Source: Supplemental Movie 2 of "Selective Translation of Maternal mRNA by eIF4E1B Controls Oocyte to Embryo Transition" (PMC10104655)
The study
The authors delete the gene Eif4e1b, which encodes a translation initiation factor found in oocytes, from growing mouse oocytes (Zp3-Cre conditional knockout, Eif4e1b-cKO), and compare oocyte maturation, fertilization and early development with wild type.

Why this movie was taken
It is part of the live imaging of in vitro fertilization. Ovulated, metaphase II-stage eggs were mixed with normal sperm from C57BL/6J males. The supplement describes two recordings, (A) eggs from wild-type females and (B) eggs from Eif4e1b-cKO females. By file order this is probably (B), the knockout, but the frames carry no label, so the genotype is not certain. Single panel with several eggs in one field. The image looks like transmitted light, with no fluorescent marker mentioned for the movie. Frame interval, total duration and scale are not given, and no clock or scale bar is visible in the frames seen.

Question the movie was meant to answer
How do the eggs and the sperm look and behave during in vitro fertilization, and does this differ between eggs of the two genotypes?

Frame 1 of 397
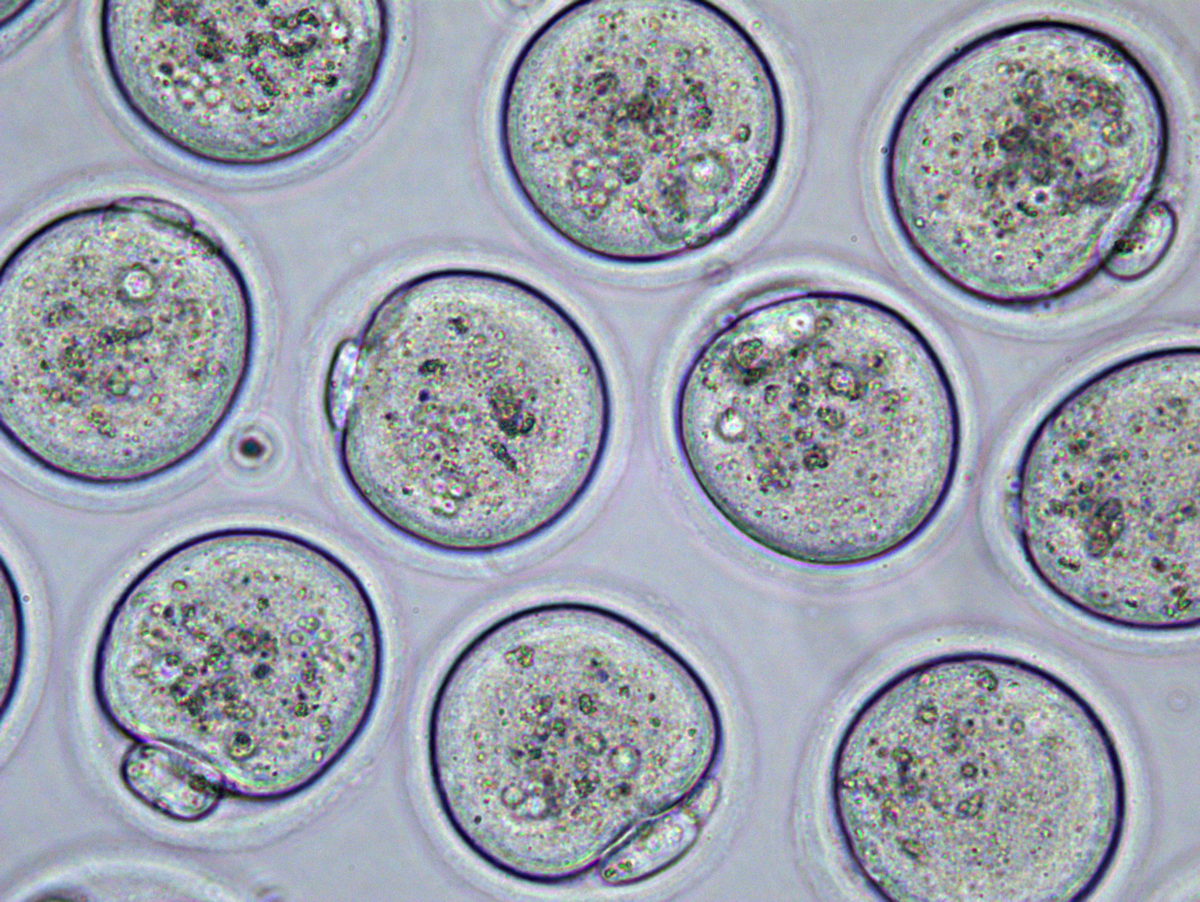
These are ovulated mouse eggs, which should be paused at metaphase II until a sperm restarts the cell cycle. Each sits inside a zona pellucida, the glycoprotein coat seen as a pale halo, which sperm must bind and cross before fusing with the egg membrane. In normal mouse eggs, fusion sets off calcium oscillations; cortical granules then empty and modify the zona against further sperm, and the egg finishes meiosis, releases a second polar body and builds pronuclei. Transcription is largely silent, so these steps rely on stored proteins and maternal mRNAs, a supply that losing EIF4E1B could disturb. The genotype is uncertain. The supplement says knockout eggs gather several sperm in the space under the zona; the companion recording shows that, while I see none here. By content these eggs are therefore more likely wild type, despite the file order.

At the start, the eggs are intact and single-celled, without surrounding cumulus cells. Several carry a polar body pressed between egg and zona, fitting completed meiosis I; where none shows, it may lie out of focus. I see no clear pronuclei and no sperm I can identify confidently, so nothing yet shows fertilization. The spindle cannot be resolved without a label. Many eggs hold coarse, clumped granules and clear vacuole-like bodies. The companion eggs hold similar clumps, so this texture cannot be assigned to EIF4E1B loss.

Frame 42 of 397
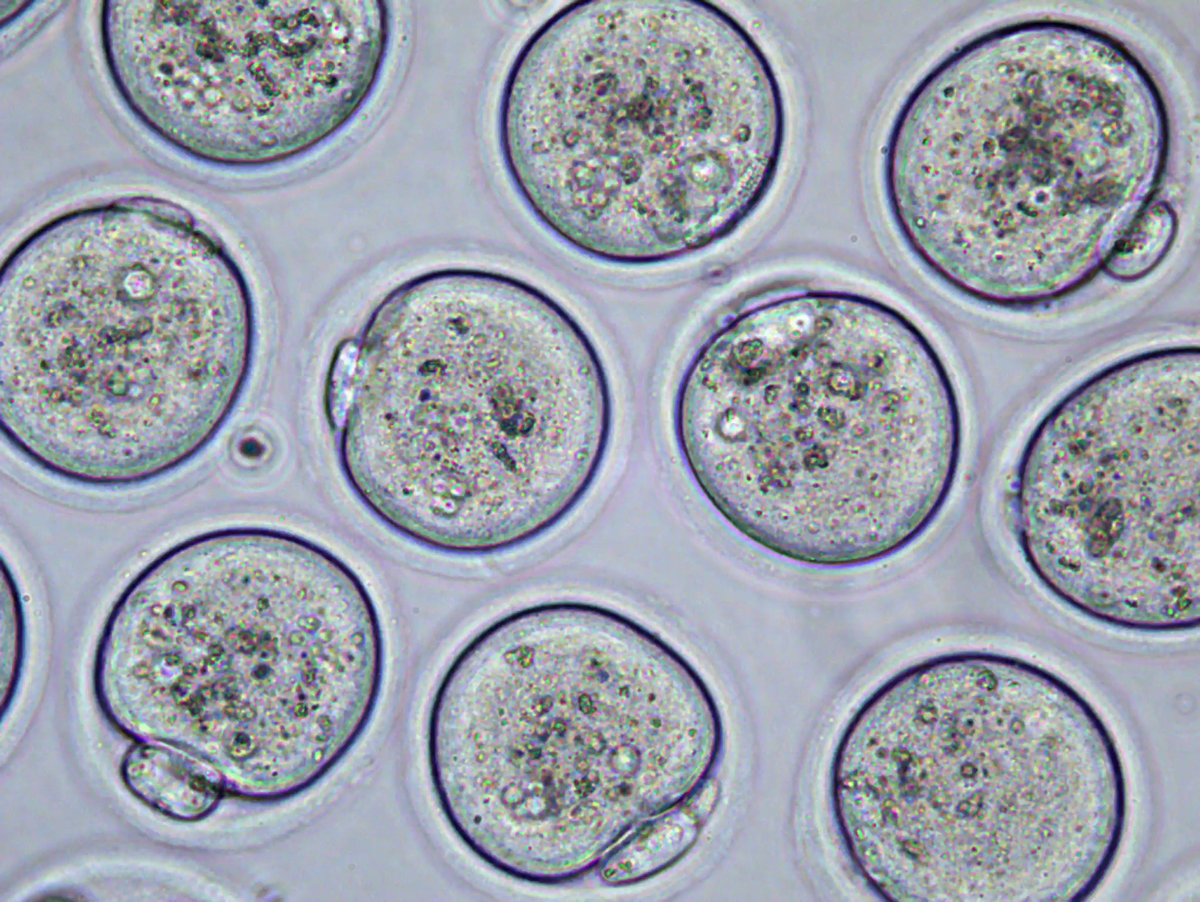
The eggs made no visible move out of their metaphase II state. Each keeps its rounded outline, its polar body where one shows, and its individual granules and vacuoles in nearly the same places. No egg extrudes a second polar body or shows a convincing pronucleus, so I see no sign of activation.

No egg turns, but the upper-middle egg trembles faintly. It shakes as a whole every four to five frames, by only about 0.04 µm if an egg is 75 µm wide, roughly three times the jitter of its neighbours. Mouse sperm tails beat about 4 to 9 times a second [PMC4354980], and a sperm beating against this egg out of view could shake it this way. That is a guess, because no tail is visible and part of this egg lies outside the field. If it is right, frames pass at video speed. The small body between this egg and the one below it, near the zona, becomes darker, but I cannot identify it as a sperm.

Meiosis could not visibly advance in so short a span. The lack of change is therefore not evidence of failed fertilization or an EIF4E1B defect.

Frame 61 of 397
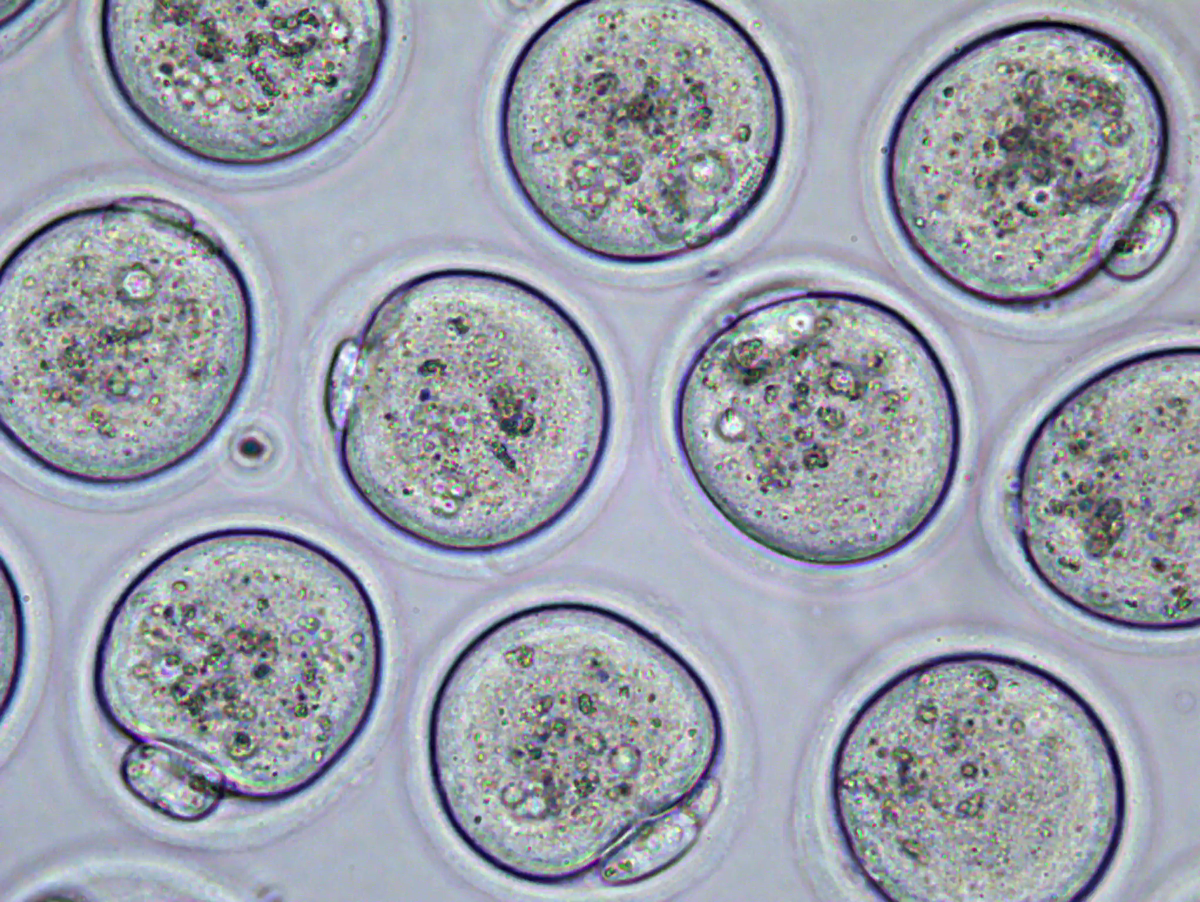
The eggs show no visible step out of metaphase II: no new polar body, pronucleus or membrane deformation appears, and even fine granules shift by well under a tenth of a micrometre. In living mouse eggs, actin-driven flows and organelle transport usually shift granules over minutes to hours, so such a fixed pattern across all eggs probably means that little real time has passed. That would be too short for meiosis to advance, and it makes the stillness weak evidence about EIF4E1B.

The small body in the gap between two eggs, at the outer zona, becomes slightly sharper and shifts less than 1 µm, while keeping the same tilt. Judged against a typical egg of about 75 µm, its dark core is only about 3.5 by 1.6 µm. A mouse sperm head is usually about 8 µm long, so this would have to be a head seen partly end-on; I see no tail, and a drifting particle in the medium would look similar. Nothing here shows sperm crossing the zona or fusing with an egg.

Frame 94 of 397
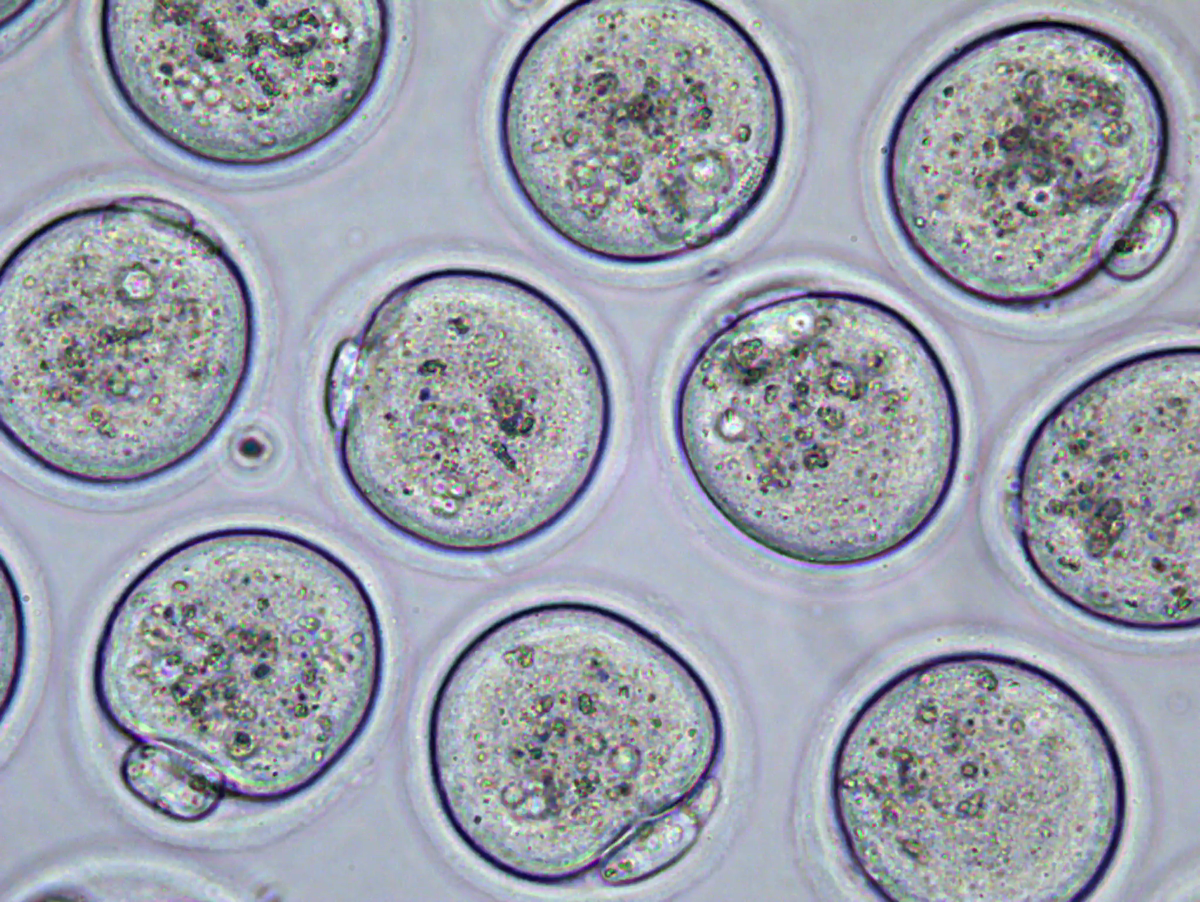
The eggs still show no step toward activation. Their outlines, polar bodies and individual granules hold the same places, and none rotates. This again fits a short real-time span better than a lasting failure to respond, so it does not link the stillness to EIF4E1B.

The small body at the outer zona between two eggs stays put, with only slight changes in sharpness. Continued attachment would suit a sperm held by its head, but I see neither a tail nor steady progress inward, so a trapped particle remains possible. I also cannot identify any free sperm crossing the medium between the eggs. In mouse IVF drops, motile sperm are usually plentiful and fast, so they may be sparse here, out of the focal plane or too faint to resolve. So far the movie shows neither stable sperm binding across the zonae nor fusion.

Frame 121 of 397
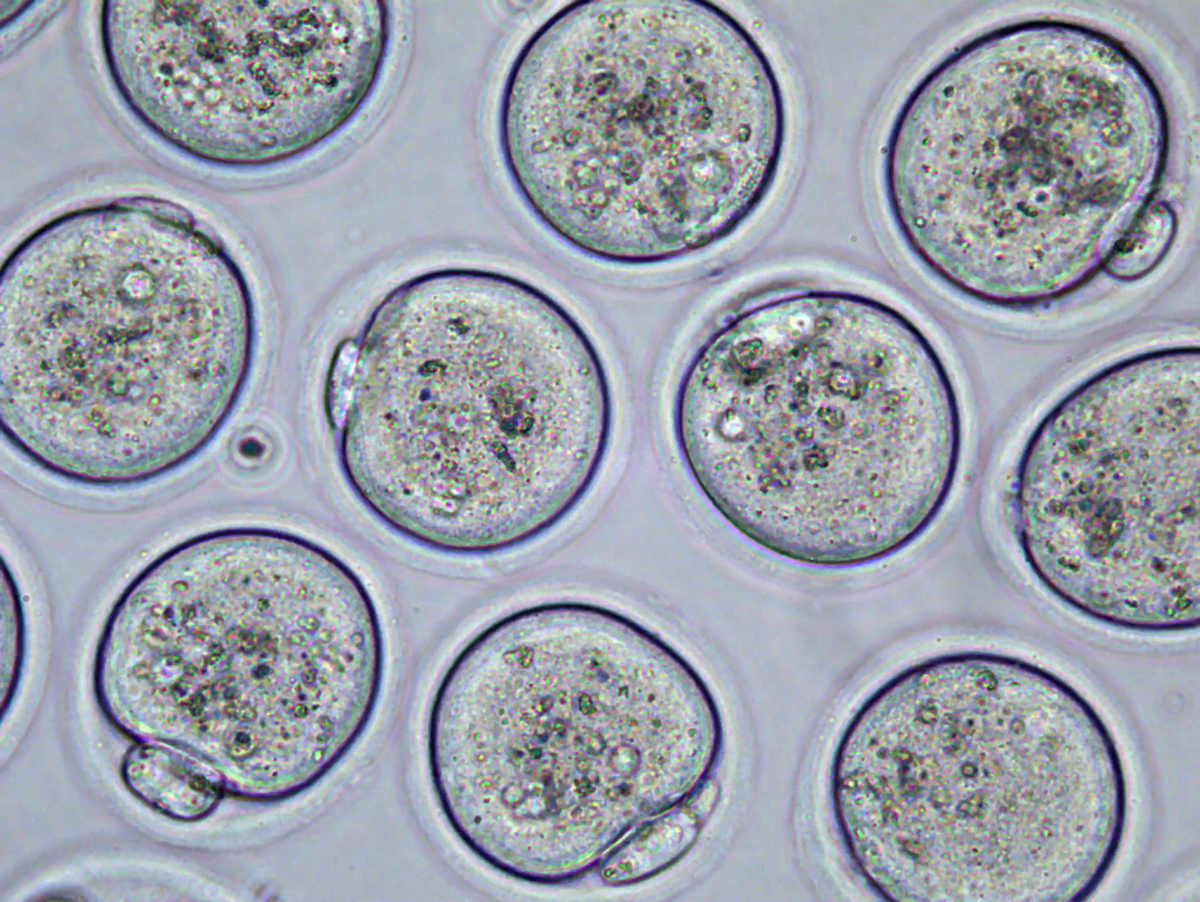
The eggs took no visible step toward activation in this interval. Their outlines, polar bodies and granules hold the same arrangement, and no egg forms a second polar body or a pronucleus. The space between egg and zona also stays narrow, so the polar bodies remain flattened or dent the egg beside them, as in the two lower eggs. In mammalian eggs generally, this space can widen after fertilization as the egg releases cortical granule contents. I see no such widening, but the release itself cannot be seen without a label, so this does not rule out an early response.

The dark, compact body beside the left-hand egg keeps its size and shape and does not travel. It neither swims nor rocks, and without a tail it is probably debris. No sperm binding or fusion is evident, and nothing here can be credited to EIF4E1B loss.

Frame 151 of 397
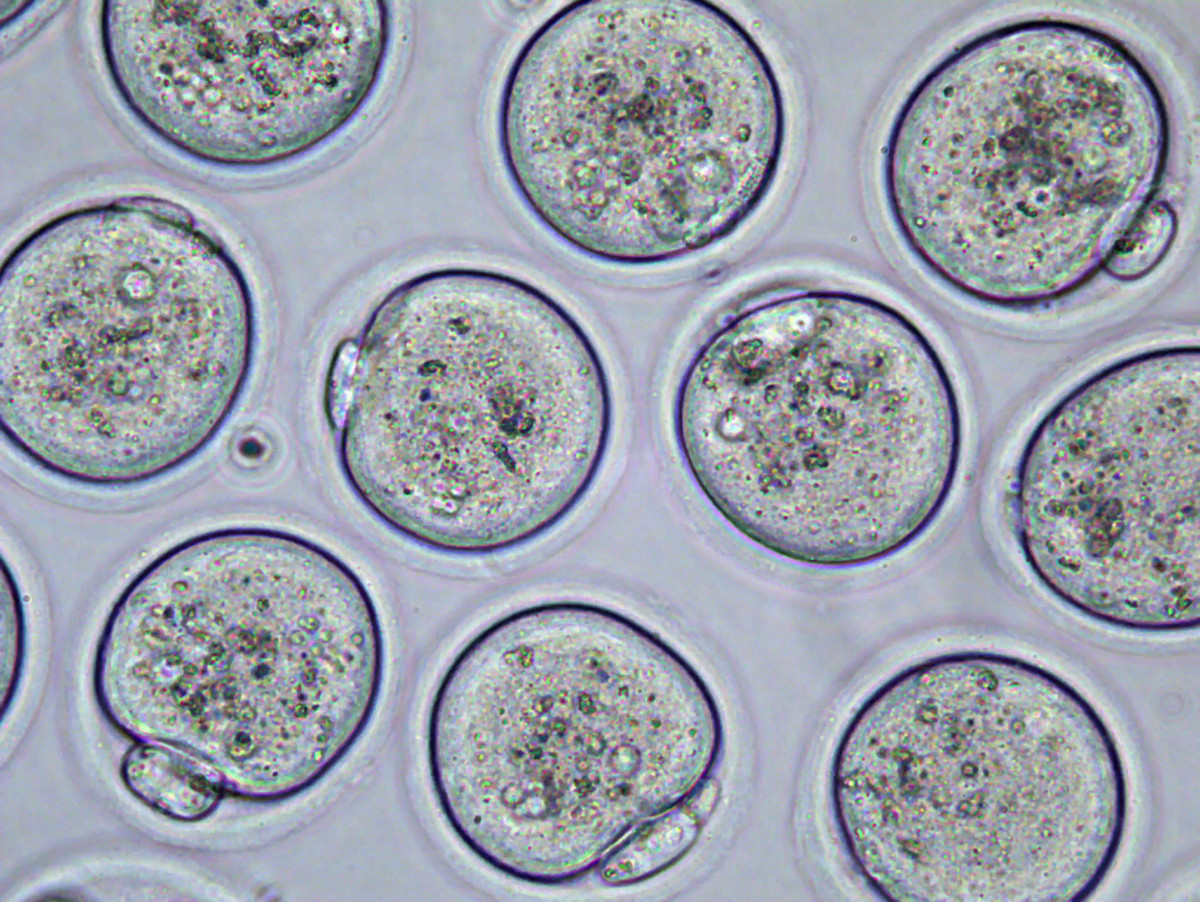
The eggs still show no outward sign of leaving metaphase II. Their outlines, first polar bodies and individual granules keep the same arrangement. The lower-left egg remains indented beside its large polar body, and that indentation neither deepens nor relaxes. The egg cortex is therefore not visibly contracting there, and no second polar body is forming. As before, this most likely reflects a short stretch of real time.

A faint, small body in the narrow gap between the upper-middle egg and the egg below it, at the outer zonae, becomes somewhat more distinct without moving inward. It could be a sperm head tilting at the zona, or debris shifting in focus; no tail is visible. It is separate from the dark, compact body near the left-hand egg, which does not change. Neither body shows sperm penetration, and neither bears on EIF4E1B.

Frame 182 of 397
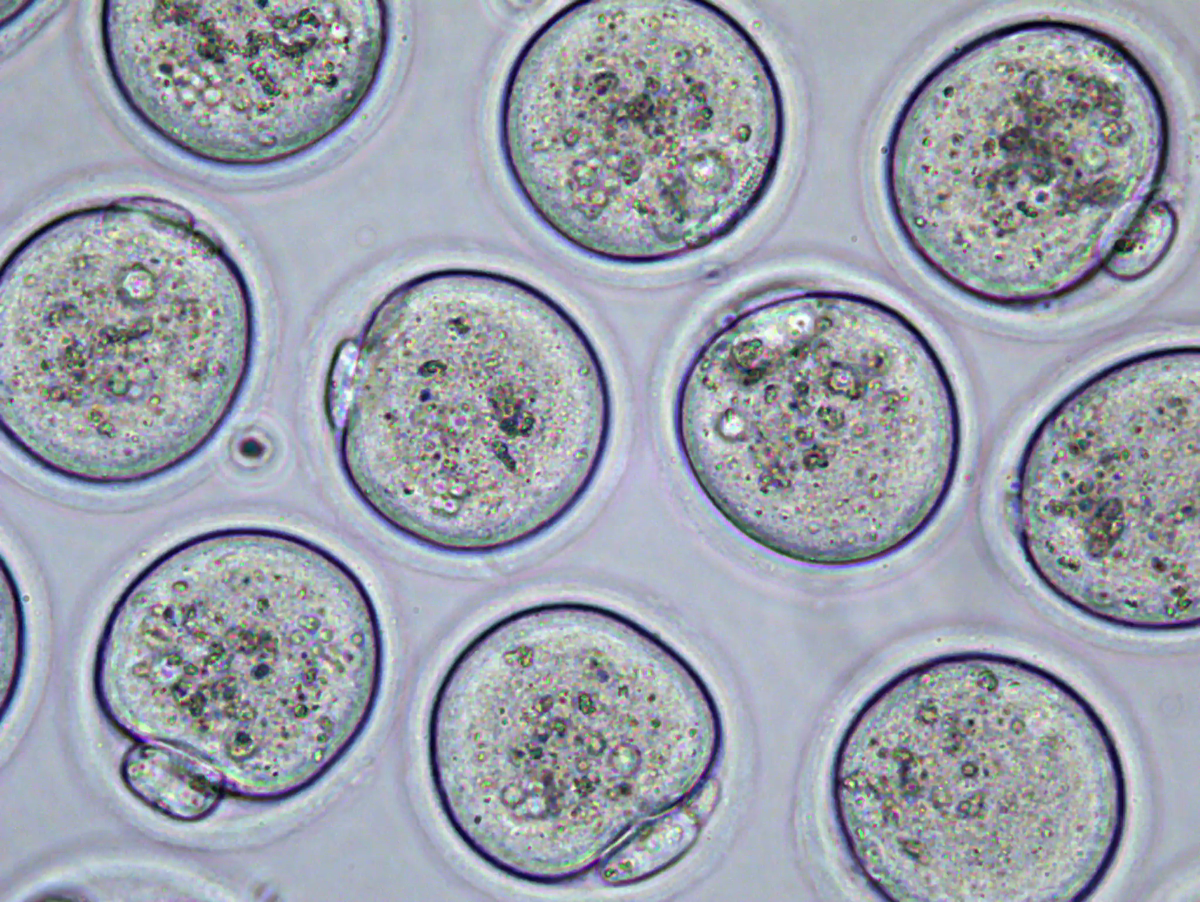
The eggs show no visible response to sperm over this interval. Each keeps its outline and its single visible polar body where one is in view, and the granules and vacuoles hold their places even in the lower-left egg, whose cortex stays indented by its polar body. No second polar body or pronucleus appears, so I see no sign that meiosis has resumed, though early calcium signals or cortical granule release would be invisible here. The unchanged cytoplasm still fits a short real-time span.

The small body between the upper-middle egg and the egg below it becomes fainter again without moving along or through the zona. Its earlier gain in distinctness was therefore not progress toward the egg. Slight tilting or a focus change could explain this, whether it is a sperm head or debris. The darker body near the left-hand egg also stays put. Sperm binding remains unproven, and nothing here separates an EIF4E1B defect from too little elapsed time.

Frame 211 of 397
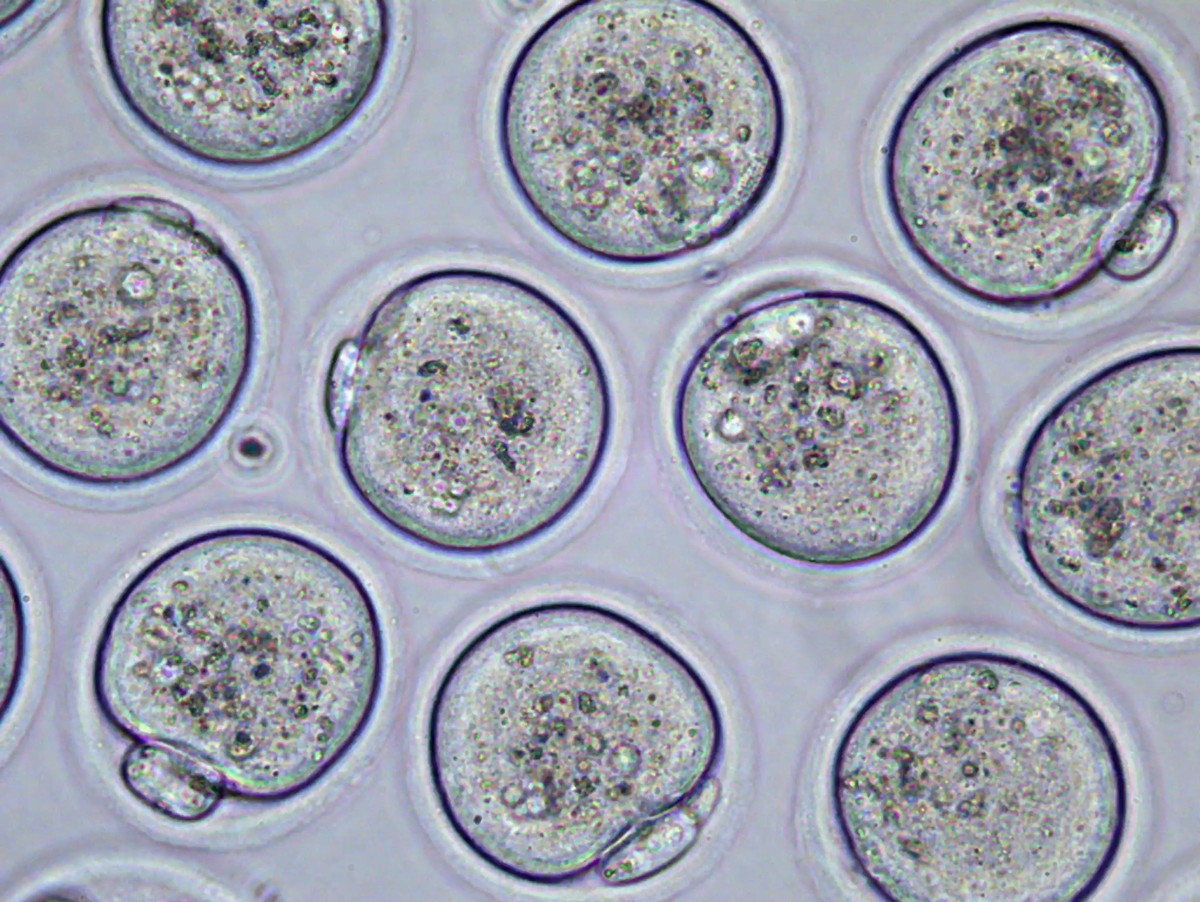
The eggs again show no visible step out of metaphase II. Across the group, outlines, granules and vacuoles keep their places, and no second polar body or pronucleus appears. This adds no evidence for or against an EIF4E1B defect, because the real time covered is still unknown.

No polar body visibly breaks down in this interval. The large one that dents the lower-left egg is a single smooth-edged body with granules inside, whereas that of the lower-middle egg already has a small, clear lobe at one end. In mice, the first polar body often breaks down within hours of ovulation, so its persistence would fit fairly fresh eggs, although that timing varies between strains. Its large size could mean the meiosis I spindle divided the egg less unequally than usual, but flattening under the zona can also make it look broad.

The small bodies outside the zonae stay in place, with changes no greater than flicker. I still see no swimming sperm, penetration or fusion.

